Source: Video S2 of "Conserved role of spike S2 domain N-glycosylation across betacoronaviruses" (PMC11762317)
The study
The authors remove five N-glycosylation sites in the stem region of SARS-CoV-2 spike, singly and in combination, by Asn-to-Gln mutation, and test what this does to spike and to viral entry.

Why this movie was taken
It is one of a set of live co-culture assays for cell-cell fusion (syncytia formation), comparing parent spike, glycan-site mutants and a no-spike control. Here the spike is mutant G1 (N1098Q, one site changed, on a D614G, Flag-tagged spike). Donor 293T cells, transfected with spike a day earlier and labelled with the green dye CMFDA, were laid onto a monolayer of unlabelled 293T cells expressing human ACE2 (acceptors). Green marks the donor cells' dye, not spike itself; the grey image is transmitted light showing all cells. Single panel, Incucyte imaging started immediately after mixing, every 2 h for 24 h; the clock is printed at lower right. Scale bar 400 µm; field 1.75 x 1.29 mm.

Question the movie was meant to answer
Do donor cells carrying this spike fuse with the ACE2 cells, and if so, when and over how much of the field?

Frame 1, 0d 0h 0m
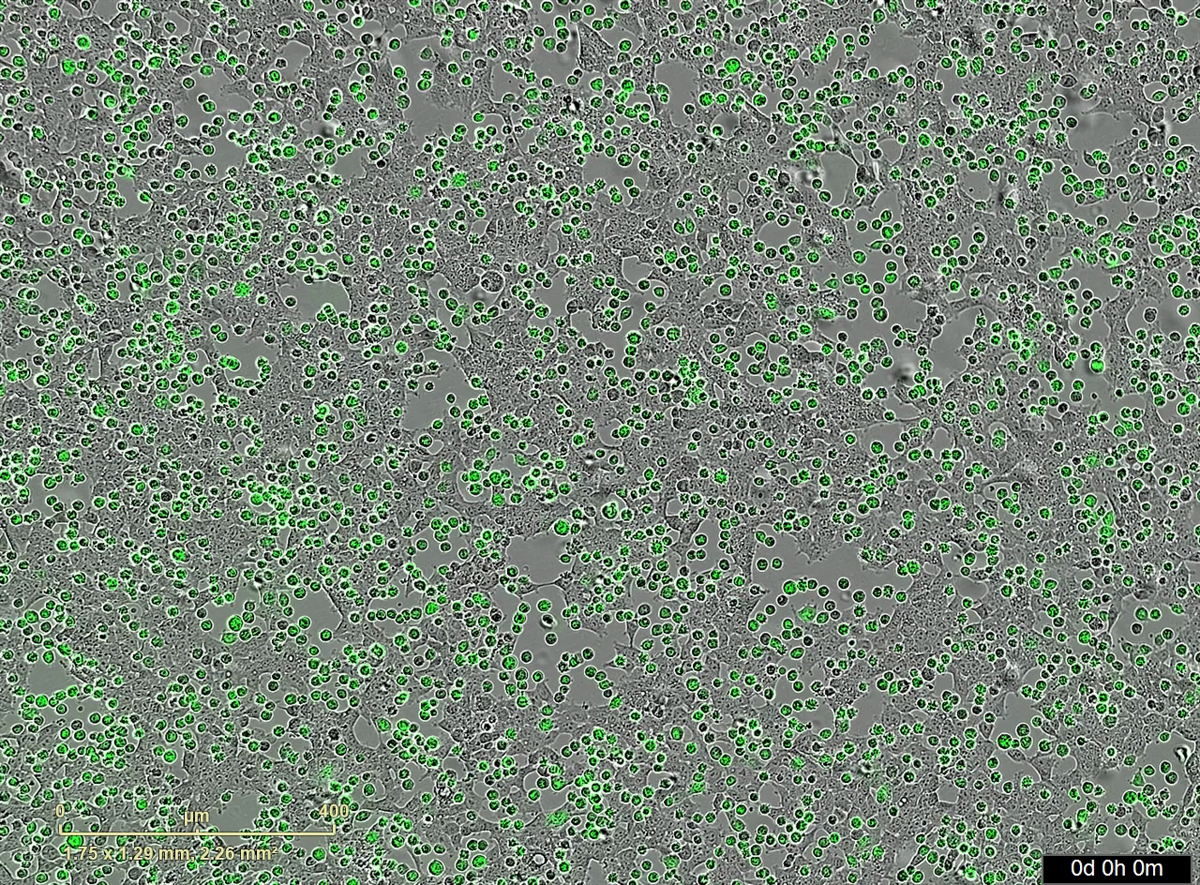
The system is two populations of 293T cells meeting: donors that carry G1 spike and acceptors that display ACE2. Spike on a donor surface can bind ACE2 on a neighbour through S1. Once proteases have primed S2, it inserts its fusion peptide into the neighbour's membrane and folds back, drawing the two membranes together until a pore opens. If pores widen, the cells share cytoplasm and nuclei as a syncytium, and the acceptor can become a new fusion partner's bridge. G1 lacks the N-glycan at N1098 in S2, so the experiment asks whether spike can still reach the surface and refold productively without it. CMFDA is trapped inside donors, so its spread into large shared cell bodies would report cytoplasmic mixing.

At mixing, the donors have settled but not yet spread. Nearly all dye sits in separate, phase-bright-rimmed spheres about 15–20 µm across, the size of single rounded cells, lying singly or in clusters over flat, undyed acceptors and in the gaps between them. Many donor–acceptor contacts are therefore already available, though not uniformly. A few diffuse dyed patches are probably flattened or out-of-focus donors; very early fusion cannot be excluded. No large dyed syncytium is evident, making this the unfused baseline.

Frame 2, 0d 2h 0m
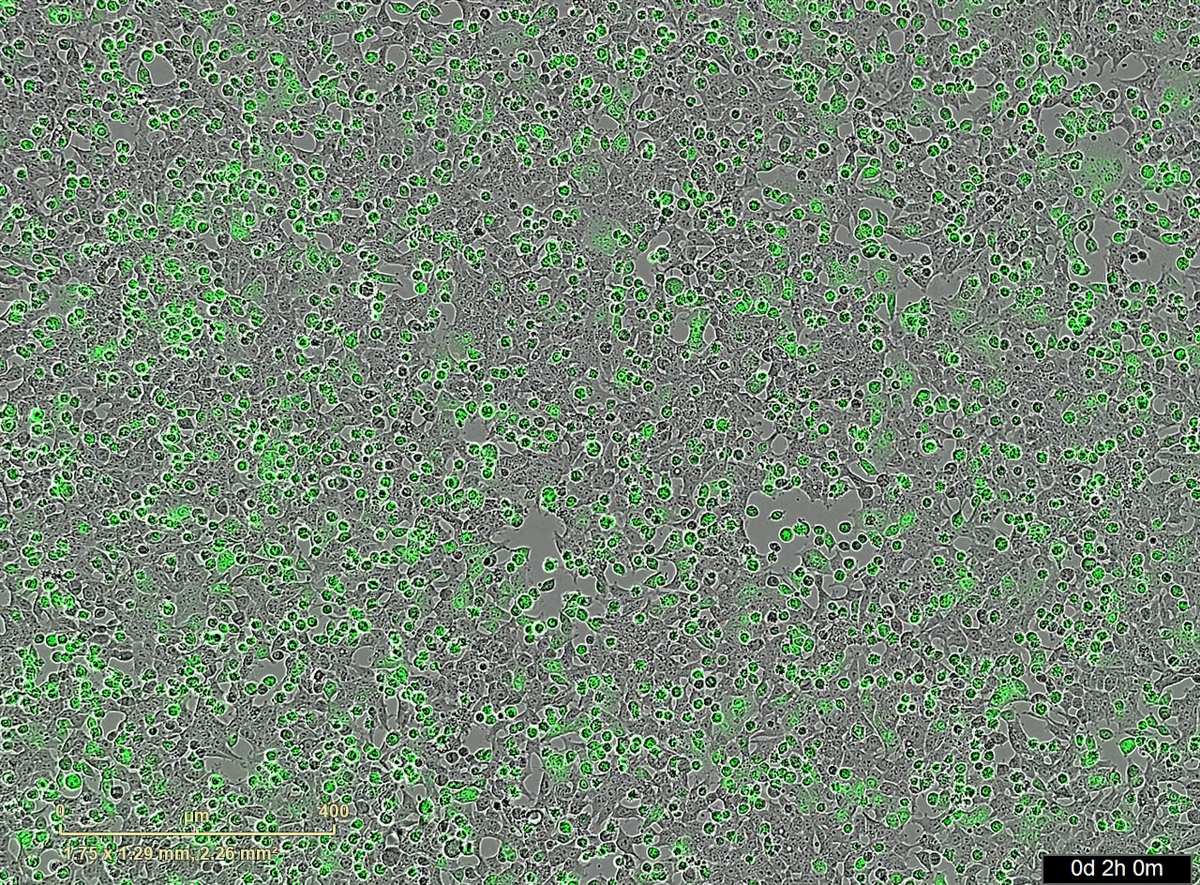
Spike-mediated fusion has probably begun at scattered donor–acceptor contacts, while most donors are still only attaching. Diffuse, weak CMFDA patches now lie within the monolayer, some roughly 50–80 µm across, several times wider than a rounded donor and without its sharp bright rim. That is what dye would do if a fusion pore widened and donor cytoplasm diluted into one or more acceptors. It would mean that at least some G1 spike reaches the surface, engages ACE2 and refolds without the N1098 glycan. Nuclei cannot be counted at this scale, and a flattened or out-of-focus donor could explain the smaller patches, so I would call these candidate syncytia.

Adhesion is advancing in parallel: some dyed cells have become angular or spindle-shaped at single-cell size, which is spreading rather than fusion, and many bare gaps have narrowed as cells spread into them. Most donors remain round and separate, so any fusion is still local.

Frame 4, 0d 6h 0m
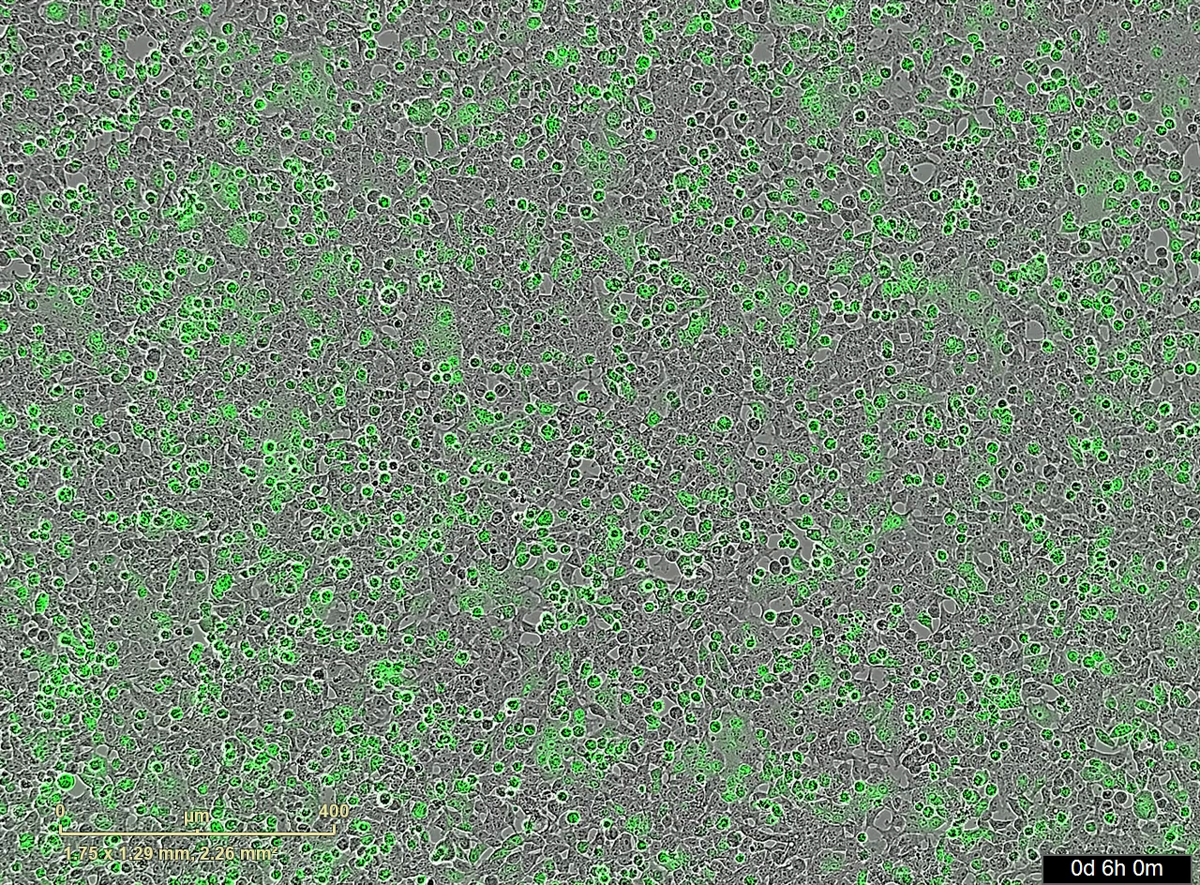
Fusion has probably advanced at scattered sites, with established syncytia persisting and some taking in more neighbours. Several weak CMFDA patches from 2 h are still recognisable near the same places, which makes a passing out-of-focus donor less likely. The patches are now more numerous, and the larger ones reach about 80–120 µm with dyed granular cytoplasm, as expected if donor contents were diluted into acceptors. This strengthens the case that G1 spike can still drive fusion without the N1098 glycan. Spike carried into a fused cell's membrane could then engage ACE2 on the next acceptor, though that spread is inferred.

Attachment is the broader change. The large bare areas had mostly closed by 4 h, and fewer donors remain round and bright-rimmed by 6 h; many are angular, flattened, single-size cells. Donor spreading enlarges the contact area available to spike, but it also makes small fusions harder to distinguish. Most of the field still looks unfused.

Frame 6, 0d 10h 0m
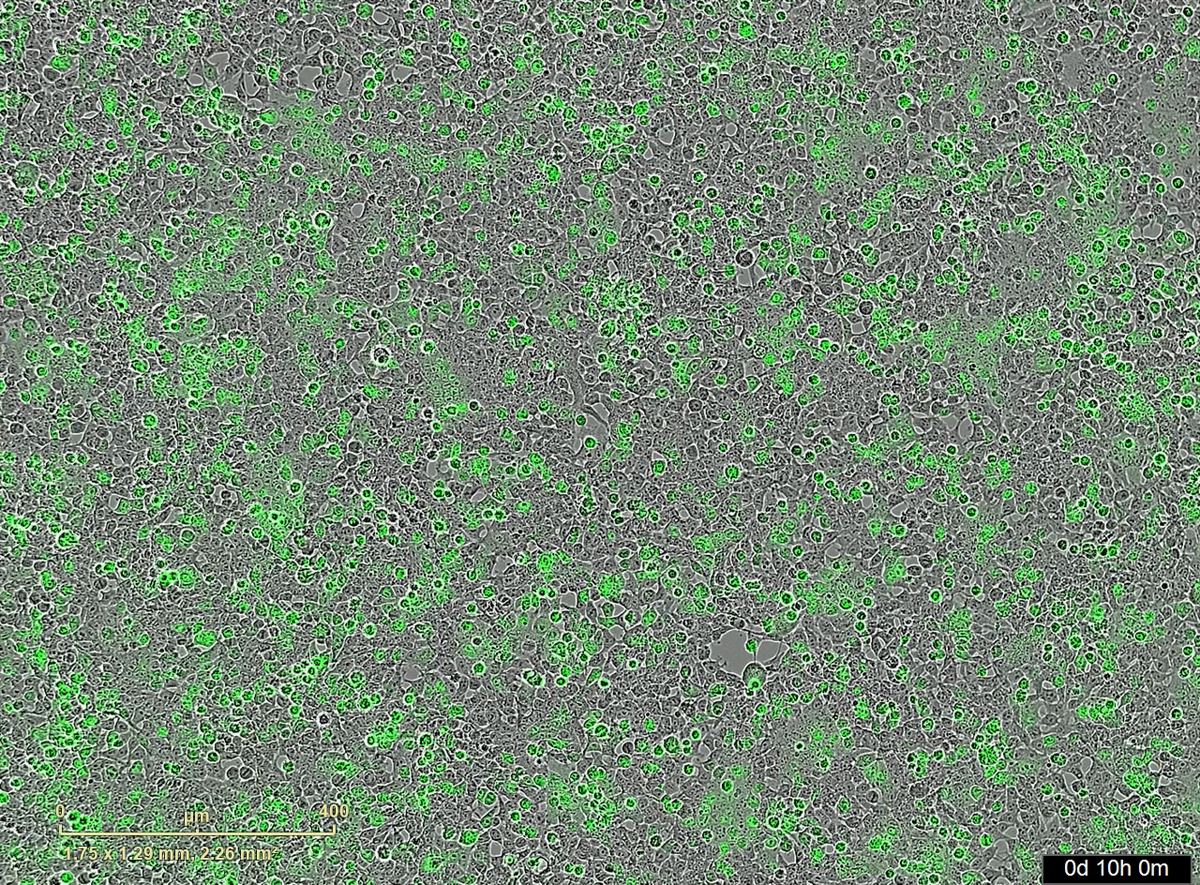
Syncytia probably keep enlarging and joining at scattered sites, rather than fusion sweeping through the culture. Several diffuse CMFDA patches seen at 6 h persist beside the same neighbours. By 10 h more such areas are present, and the broadest reach roughly 120–150 µm, with weak, speckled dye running across what were separate cell outlines. The broadening is gradual over the interval: dyed, border-poor areas rise from about 6% of the field at 6 h to 7–8% at 8 h and 9% at 10 h. Donor division could also dilute dye, but it would leave small separate cells, so cytoplasmic sharing explains the wide patches better. G1 spike therefore still seems fusion-competent without the N1098 glycan; whether it is slower than parent spike cannot be judged from this culture alone.

Most donors remain single-sized, and fewer keep a bright round rim as they settle into the monolayer. Those still unfused may carry too little primed spike or lack a productive ACE2 contact. A smooth-edged gap about 100 µm wide has opened in the lower monolayer, with a broad dyed patch next to it and a smaller weakly dyed body on its rim. Tension from these possible syncytia may have pulled it open, but ordinary retraction or detachment would look the same.

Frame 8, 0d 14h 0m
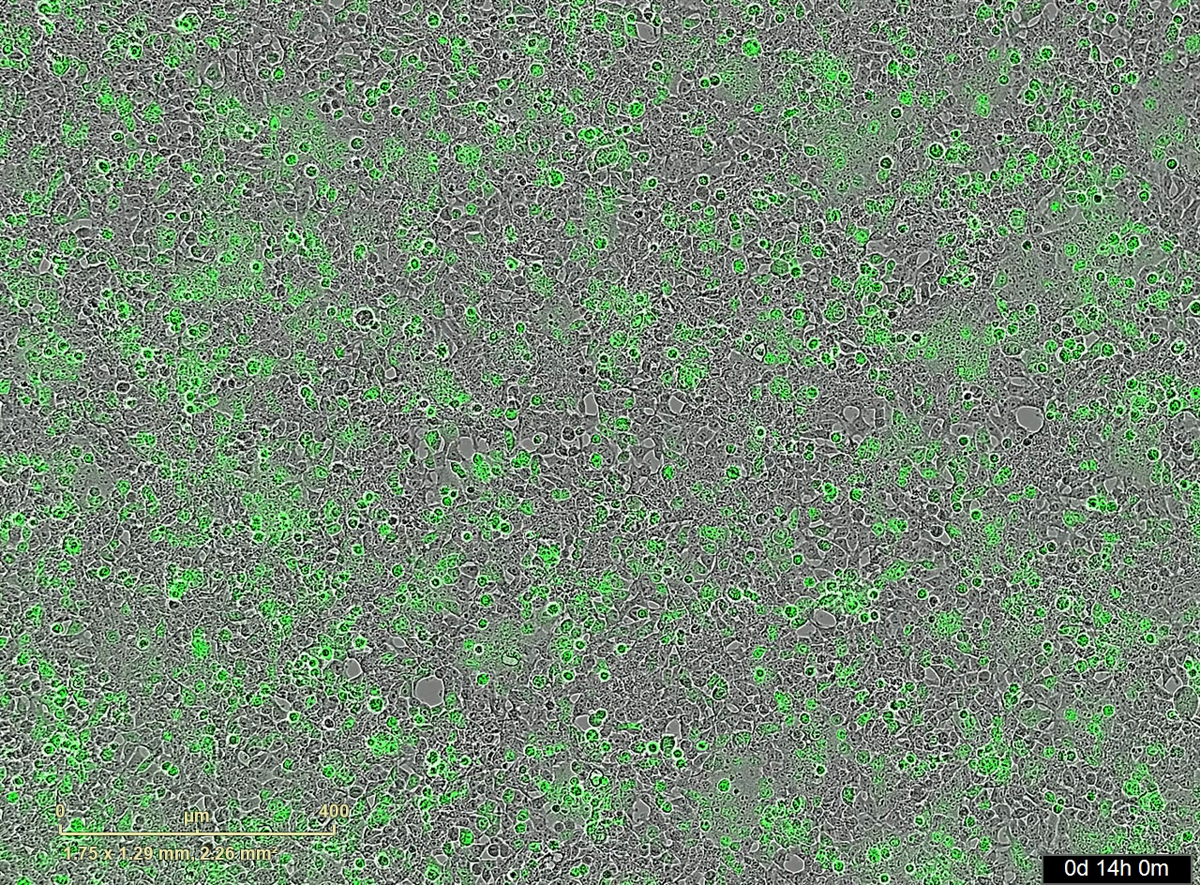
Fusion now seems to be consolidating more than spreading. Dyed, border-poor areas cover no more of the field than at 10 h, but some are becoming more continuous. Several broad CMFDA patches seen at 10 h remain beside the same neighbours. Toward the upper right they now look like smooth sheets of granular cytoplasm that together span roughly 200 µm, with only a few cell outlines still crossing them, which supports shared cell bodies over overlapping donors. The plateau in area may mean that donors with enough primed G1 spike have already used up their productive ACE2 contacts, although new small fusions would be hard to detect.

The probable syncytia are also contractile. The broad dyed patch above the 10 h gap drew together by 12 h into a raised, bright-rimmed mass with elongated neighbours beside it, and it is still raised at 14 h. The gap shrank by 12 h and is largely filled by 14 h, while smaller gaps opened next to the contracted mass. Actomyosin tension in a shared cell body would fit, though rounded cells gathered on top could contribute.

Total dye has not clearly changed since 10 h. About a quarter fewer donors are bright and round, because cells are flattening into the monolayer; that happens in the no-spike culture too, so it does not report fusion. Much of the field still keeps single-cell outlines.

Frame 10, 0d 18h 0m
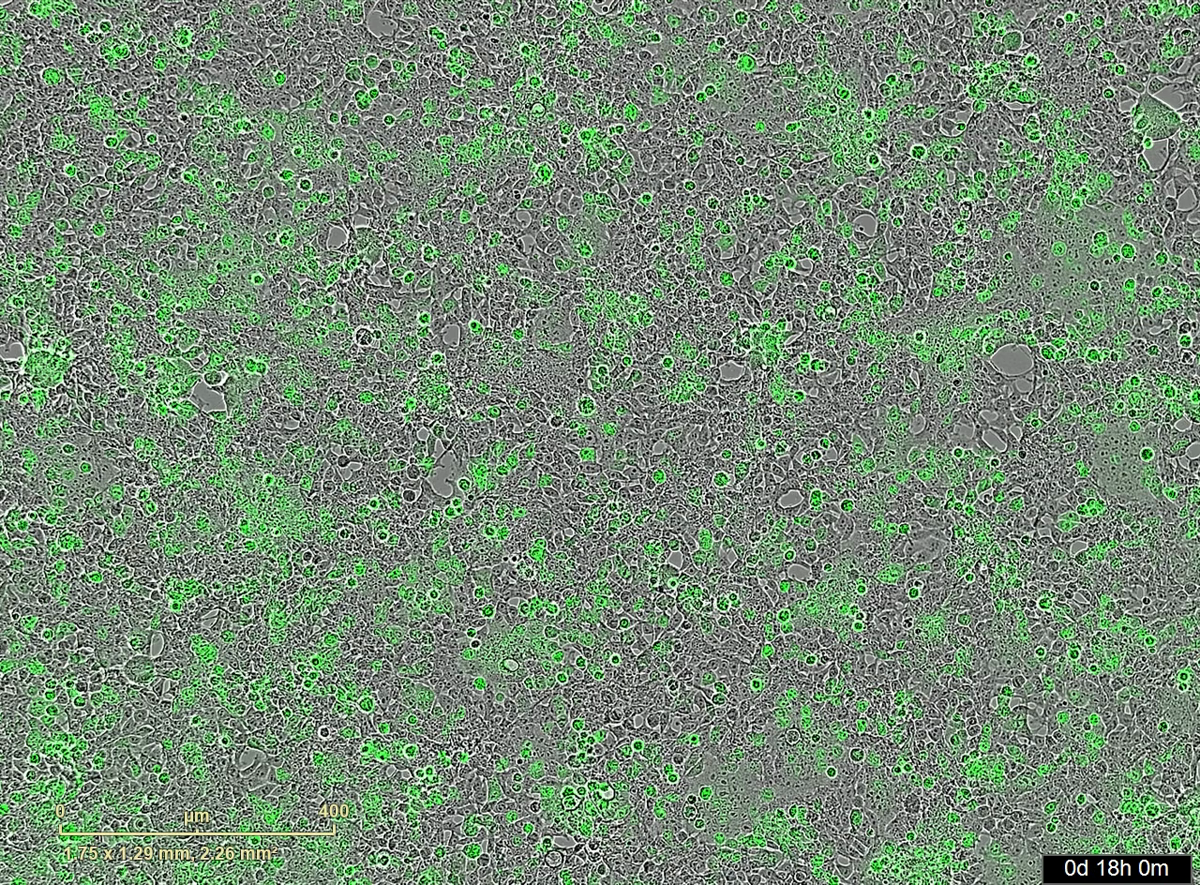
Some syncytia now seem to be pulling inward, while others spread again or remain flat, and all keep their dye. At the upper right edge, a broad, weakly dyed area still lay flat at 16 h, but by 18 h it is a compact body about 80 µm across, ringed by bare gaps and tethered by thin processes. Near the left edge, a dyed patch that lay flat at 16 h has likewise become a raised, bright-rimmed mass beside a new gap. The mass that contracted by 12 h did the reverse: it was raised at 14 h and had flattened by 16 h into a broad granular patch. Actomyosin tension in a large shared cell body, working against its adhesion, would produce both changes; early death in the compact bodies is possible but not shown. Bare gaps alone do not report fusion, since they also open in the no-spike culture.

Elsewhere, the smooth granular sheet on the right has become more continuous. Cell outlines that crossed it at 14 h are gone, and an open, weakly dyed expanse of roughly 200 µm remains, as expected if neighbouring syncytia have joined. The dyed part of the field as a whole has changed little, so this looks more like merging than a new wave of fusion. The syncytium in the lower middle persists around its bright inclusion, and its dyed area has widened modestly. Many donors still keep single-cell outlines.

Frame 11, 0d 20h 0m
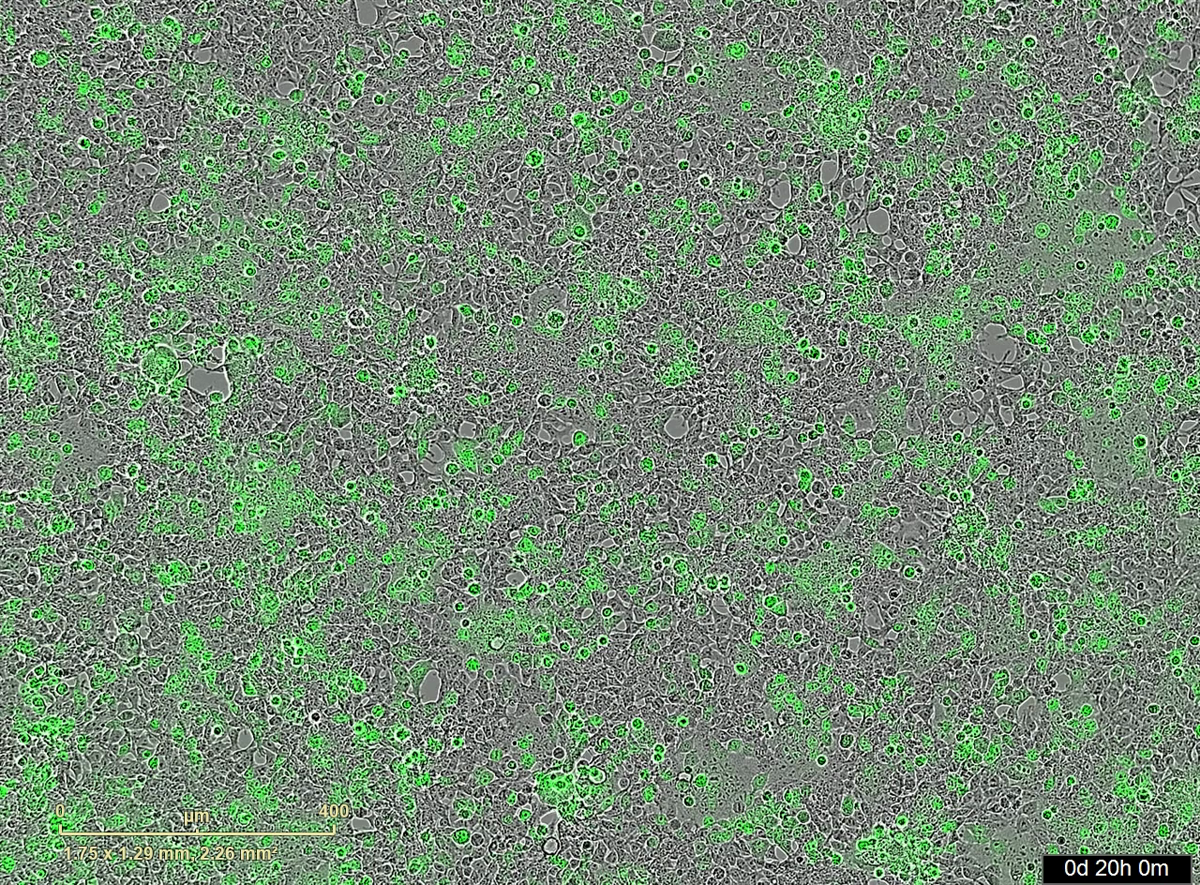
Syncytial contraction now looks like a local, changing state rather than a one-way, culture-wide collapse. At the upper right edge, the compact body has not been lost: a lobed, dyed mass still occupies its place, joined to thin, weakly dyed lobes that reach across and narrow the bare gaps. That suggests it is beginning to respread, although partial break-up cannot be excluded. At the left edge, a raised, bright-rimmed dyed mass has flattened back into the monolayer, while a dyed patch beside the neighbouring gap has rounded into a body about 60 µm across. Two more dyed patches have also risen, one near the lower edge and one right of centre, the latter now rounded, with bright inclusions. Shifting balance between actomyosin tension and adhesion could explain both directions.

The broad granular sheets on the right and the syncytium around the bright inclusion persist with little clear enlargement, and dyed, border-poor areas still cover about as much of the field as at 10 h. This fits a late plateau, perhaps because competent donor–acceptor contacts have been used up. Elsewhere, cells have partly re-covered one gap as another opened beside a dyed cell, so monolayer remodelling continues.

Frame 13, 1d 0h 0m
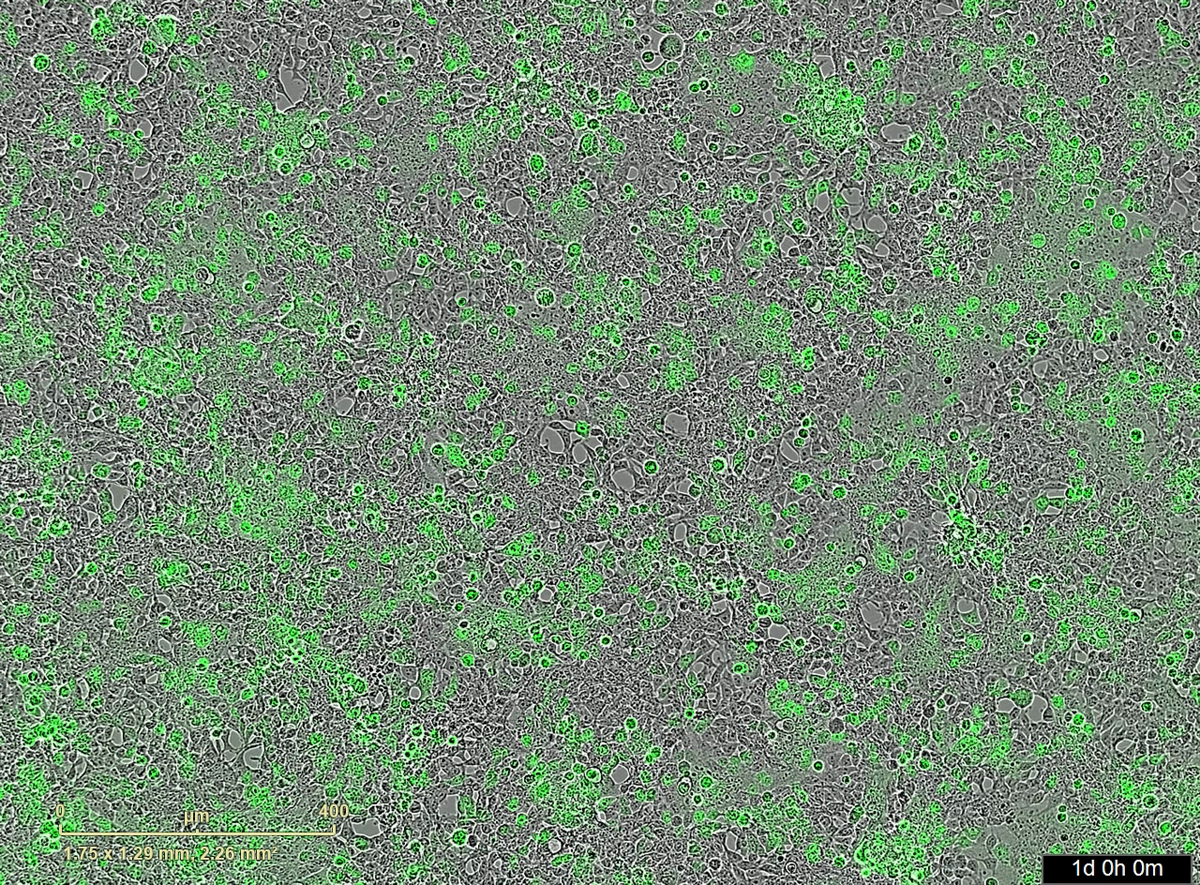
The fused cells end the day still attached and mechanically active, with fusion close to a plateau. The upper right body that had contracted by 18 h was again a broad, weakly dyed granular sheet by 22 h, with most of its bare gaps closed. The 60 µm rounded body at the left kept its bright rim at 22 h, then flattened by 24 h into a granular dyed patch as the neighbouring gap closed. A raised dyed mass near the lower edge also spread out. Toward the right, the patch already raised at 20 h did the reverse, tightening into a compact body with radiating processes by 24 h. Three bodies that respread argue that contraction here is usually reversible, as a shifting balance of actomyosin tension and adhesion would allow, though death could still follow in the compact one.

The broad sheets on the right and the syncytium around the bright inclusion persist. A smooth, weakly dyed area right of centre has widened to about 100 µm and may be further fusion, with CMFDA too diluted to mark its full extent.

G1 spike thus probably mediates fusion without the N1098 glycan, from about 2 h and mostly before 14 h, in scattered patches among many single-sized cells. In another study, N1098Q spike was less cleaved yet fused cells at levels comparable to wild type (PMC10891965). Here the no-spike culture forms no comparable sheets, while the parent culture forms much larger ones, but cell density differs between these single fields.

